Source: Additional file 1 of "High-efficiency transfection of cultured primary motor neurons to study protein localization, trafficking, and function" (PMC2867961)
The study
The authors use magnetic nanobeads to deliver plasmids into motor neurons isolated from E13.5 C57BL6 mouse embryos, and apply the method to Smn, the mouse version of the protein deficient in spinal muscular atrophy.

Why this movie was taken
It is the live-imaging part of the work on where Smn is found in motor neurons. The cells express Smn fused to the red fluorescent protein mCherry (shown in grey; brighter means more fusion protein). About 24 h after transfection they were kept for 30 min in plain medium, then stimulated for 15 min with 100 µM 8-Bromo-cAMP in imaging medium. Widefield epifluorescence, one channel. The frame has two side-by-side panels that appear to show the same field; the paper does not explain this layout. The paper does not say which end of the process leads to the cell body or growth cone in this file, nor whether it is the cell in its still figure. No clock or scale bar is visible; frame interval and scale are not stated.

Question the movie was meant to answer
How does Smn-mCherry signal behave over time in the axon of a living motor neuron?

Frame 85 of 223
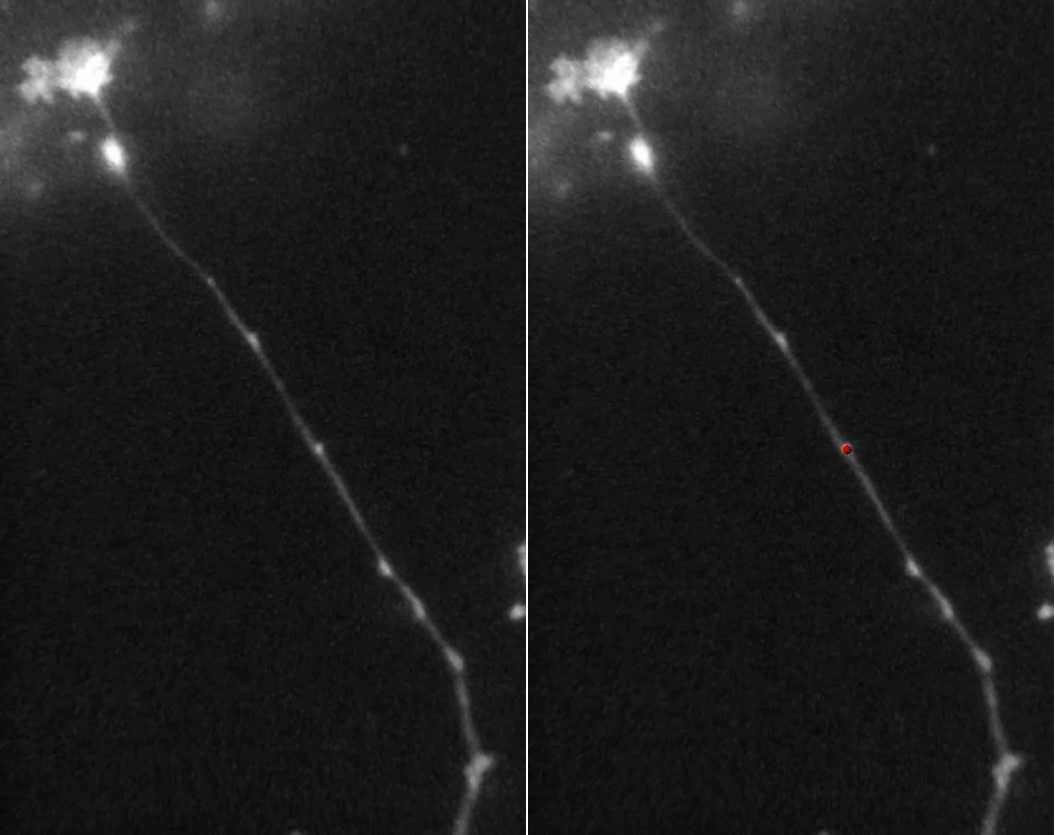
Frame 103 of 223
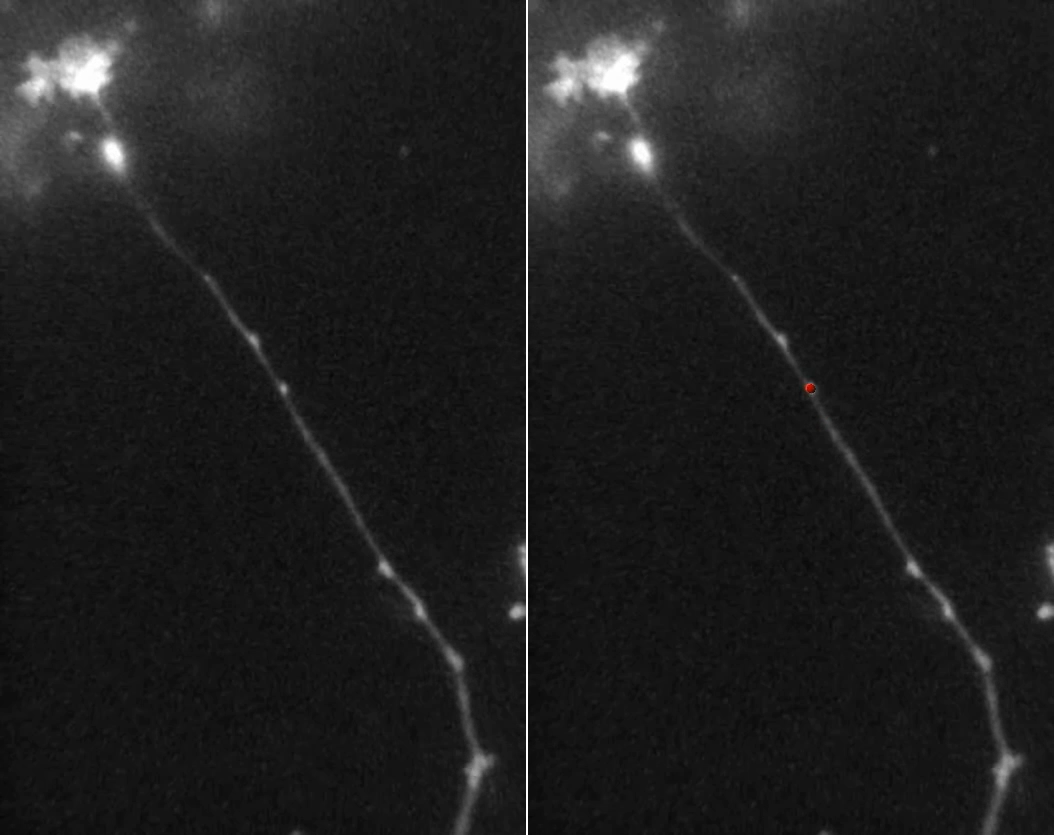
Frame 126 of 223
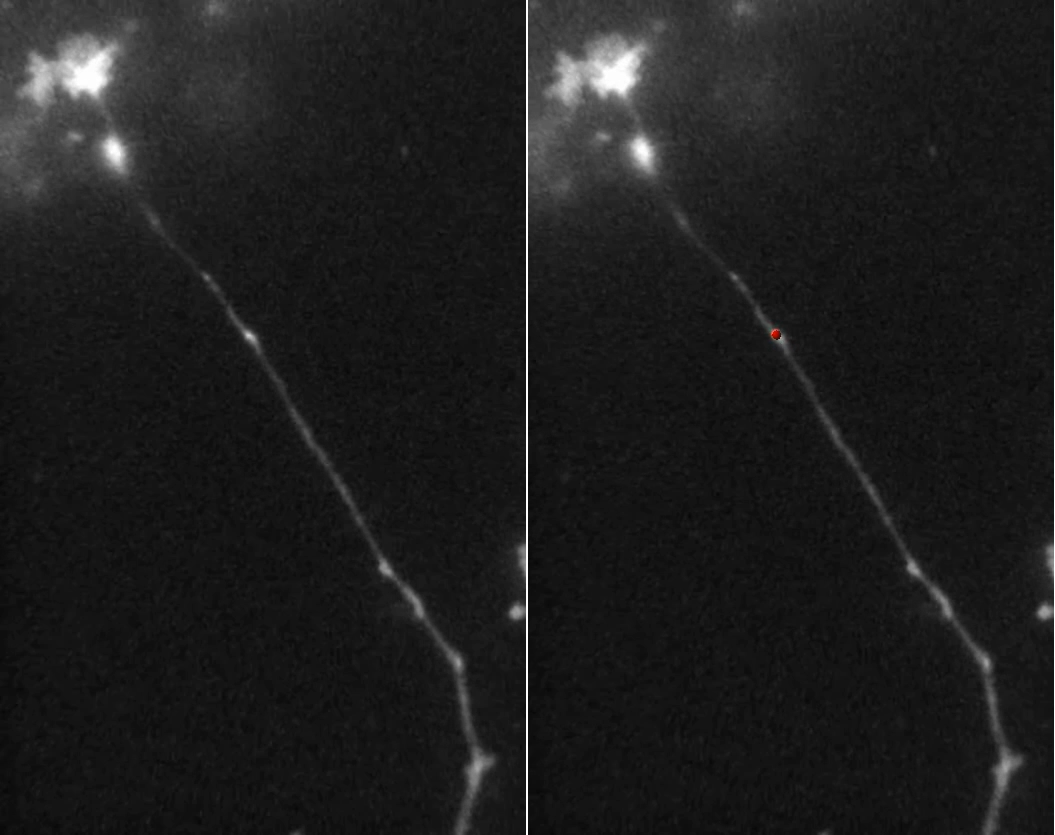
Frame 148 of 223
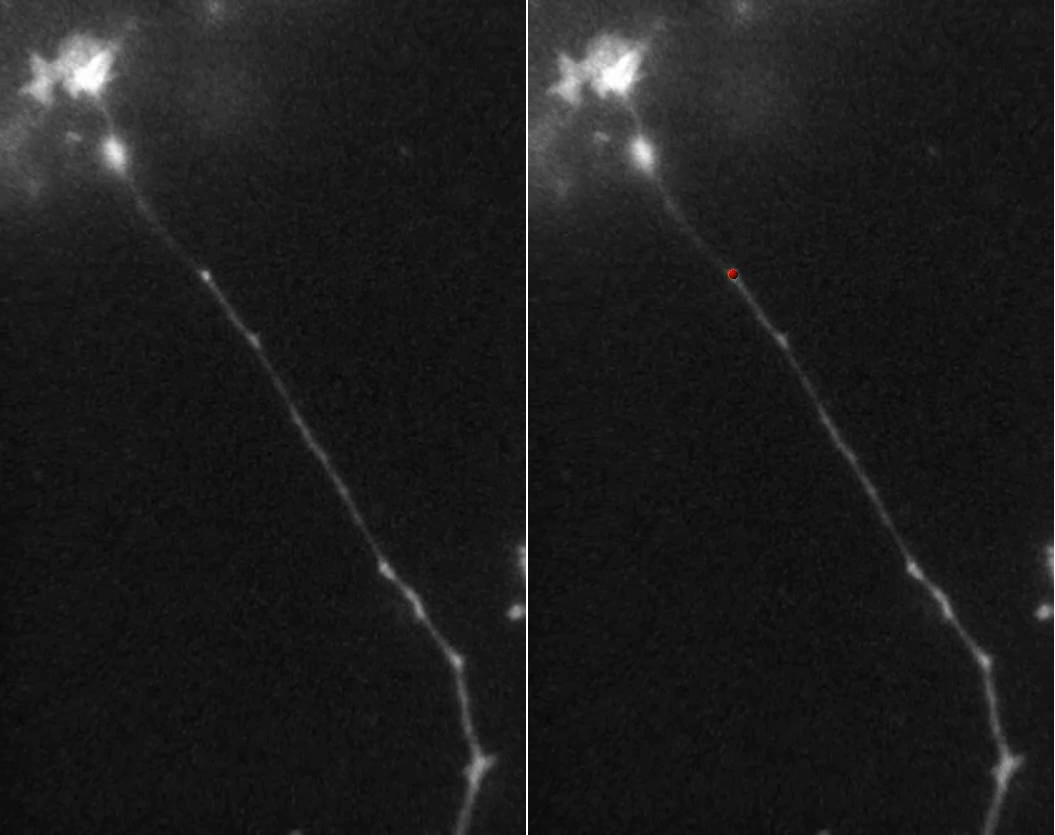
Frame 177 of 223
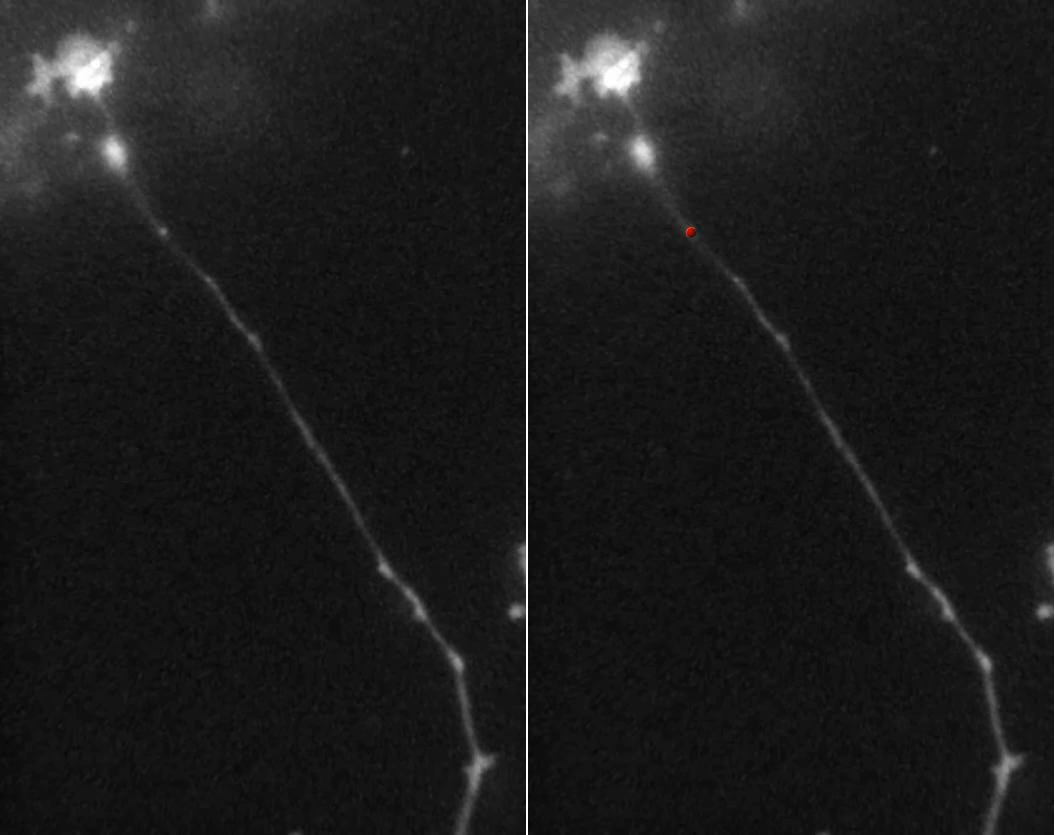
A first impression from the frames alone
A stationary Smn-mCherry site loses signal as the mobile granule passes, while the departing granule is bright. Seen: the granule meets the swelling at about 115-121, overlaps it until about 126 and separates by about 133. The swelling persists but is clearly weaker afterwards (earlier notes estimated about a third) and does not recover. The departing spot stands out at about 134-148 and then fades. Inference: resident Smn may be picked up and later shed, a docked packet may leave in exchange for the arriving one, or part of the swelling may disperse. The fainter spot shows no comparable loss after its own encounter, so contact alone does not explain it. Local defocus and bleaching are the main alternatives; bleaching alone should not produce a step at the encounter.

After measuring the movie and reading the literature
Passing granule leaves an axonal Smn cluster dimmer
In one nerve-cell axon, a stationary cluster of the Smn protein abruptly and lastingly lost about a third of its light as a bright travelling Smn spot moved off it; whether the spot caused the loss, and where most of the light went, is not known.

One Smn-mCherry granule travels towards the upper bright mass, which Fig. 5B, apparently the same cell, marks as the growth cone; the run is anterograde. On its way it crosses a bright stationary swelling. The first reader saw the swelling weaken, and the pixels confirm it: 1 of 1 bright swelling crossed, but 0 of 6 fainter features (five shaft sites, one fainter spot). Everything below rests on that one event.

What is missing comes first. There is no volume marker and no photoconversion, so cause is untested. Less than half of the trend-corrected loss, at best, is found in the departing granule and its tail, and no clear upstream rise holds the rest. The swelling dips 8% shortly before contact, and distal shaft dims by about a fifth around the same time.

What is seen: only 130 of 223 frames are distinct, drift is negligible and the swelling is unsaturated. The swelling is roughly steady for about 100 frames, then steps down as the granule leaves. Its summed signal falls by 37%, or about 30% after dividing by other swellings or shaft; its excess over the flanking shaft falls by about half; it does not recover. During overlap the two intensities add. The fitted resident signal holds to frame 124 and falls between 127 and 134, as the granule moves off.

The departing granule seems to carry a trailing shoulder at 131-141, visible by eye. Measured against a background close in time it exceeds all 42 earlier windows, the core only barely; against one late background it is unexceptional. By 143-153 the granule is as bright as before.

My best reading is that some resident Smn is pulled loose, trails briefly and disperses (about 0.45). The reader's "picked up and later shed" has partial support only. One-for-one exchange fits poorly, since the leaving packet would have to be nearly twice as bright as the arriving one. A coincidental change in the varicosity is the main rival. Focus is weaker: widths do not change and close neighbours hold.

The source passages report only speed and direction. Fusion and fission of SMN granules in neurites is described in NSC34 cells, so this belongs to a known kind. What remains new is one timed, control-normalised partial loss at a stationary cluster, in an overexpressing axon with a tag that can itself form moving particles. Photoconverting the resident pool, with a volume marker, would decide.

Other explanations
1. Coincidental dispersal, or change in varicosity volume or shape, without exchange: about 0.27. Missing test: a volume marker (cannot be run). For: pre-contact dip, shaft at s=318-380 dims around then, unclosed books. Against: most of the fall follows the granule's exit image by image; it is the largest of 2,810 overlapping window/time steps (-0.35; largest elsewhere -0.28; correlated windows, not a p value).
2. One-for-one exchange (arriving granule docks, a resident packet leaves): about 0.12. For: the two are unresolved during overlap. Against: a 5,000 loss needs a leaving packet near 11,000; measured core is about 7,000 and falls to 5,600-5,800 by 143-153; widest windows, tail included, gave 9,500-12,000 but with unreliable background.
3. Local focus change: about 0.11. Against: no widening; s=95-115 and 215-250 keep 0.91-1.06. A small tilt cannot be excluded without a z-stack.
4. Bleaching: about 0.03. Against: step shape; other bright swellings lose 7%.
5. Compression, repeated frames or display scaling: about 0.02. Against: the step lasts to the end, intensities add on entry, and Fig. 5B, rendered separately, looks consistent by eye (not measured).

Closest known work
NEAREST: PMC3524123 (opened at passages; its figure could not be viewed): EGFP-SMN granules in NSC34D neurites at 5 s intervals, Fig. 3F described as constant fusion and fission. Same: Smn granules merging and splitting in a neurite. Differs: cell line, slower sampling, no before/after intensity accounting and no transit through a stationary cluster in the passages read. LEFT AS NEW: one timed, control-normalised partial loss at a stationary axonal cluster in a primary motor neuron as a granule leaves.
PMC8385639 (opened): no active Smn transport in zebrafish motor axons; mCherry alone also forms moving particles; cites Fallini 2010/2011/2014 for moving and locally oscillating granules.
PMC5563073 (opened): RNA granules dock and leave at axon branch sites; no partial removal in passages read.
PMC6639396 (opened): dendritic RNA granules dock and undock; no intensity exchange in passages read.
PMC6565635 (opened): Imp granule exchange by FRAP, not encounters.
PMC4705540 (abstract only): moving and stationary axonal mitochondria fuse and divide; other organelle.
PMC3906212 and PMC3138199, tried as possible later Smn papers, were not in the open collection.

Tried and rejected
Automatic axon trace missed the axon; redone with seeded points. Granule sums with +/-16 px windows were unreliable within 25 px of the swelling. Mass balance over s=20-172 does not close, and a direct search for an upstream rise found none that is clear. Lasting brightening of the granule rejected: core 5,650-5,790 at 143-153 against 5,690-5,880 before. My first claim of a clear departing tail was weakened: it depends on the background used. My first statement that the fitted amplitude shows no dip before contact was withdrawn. Whole-axon defocus rejected on widths and stable neighbours.

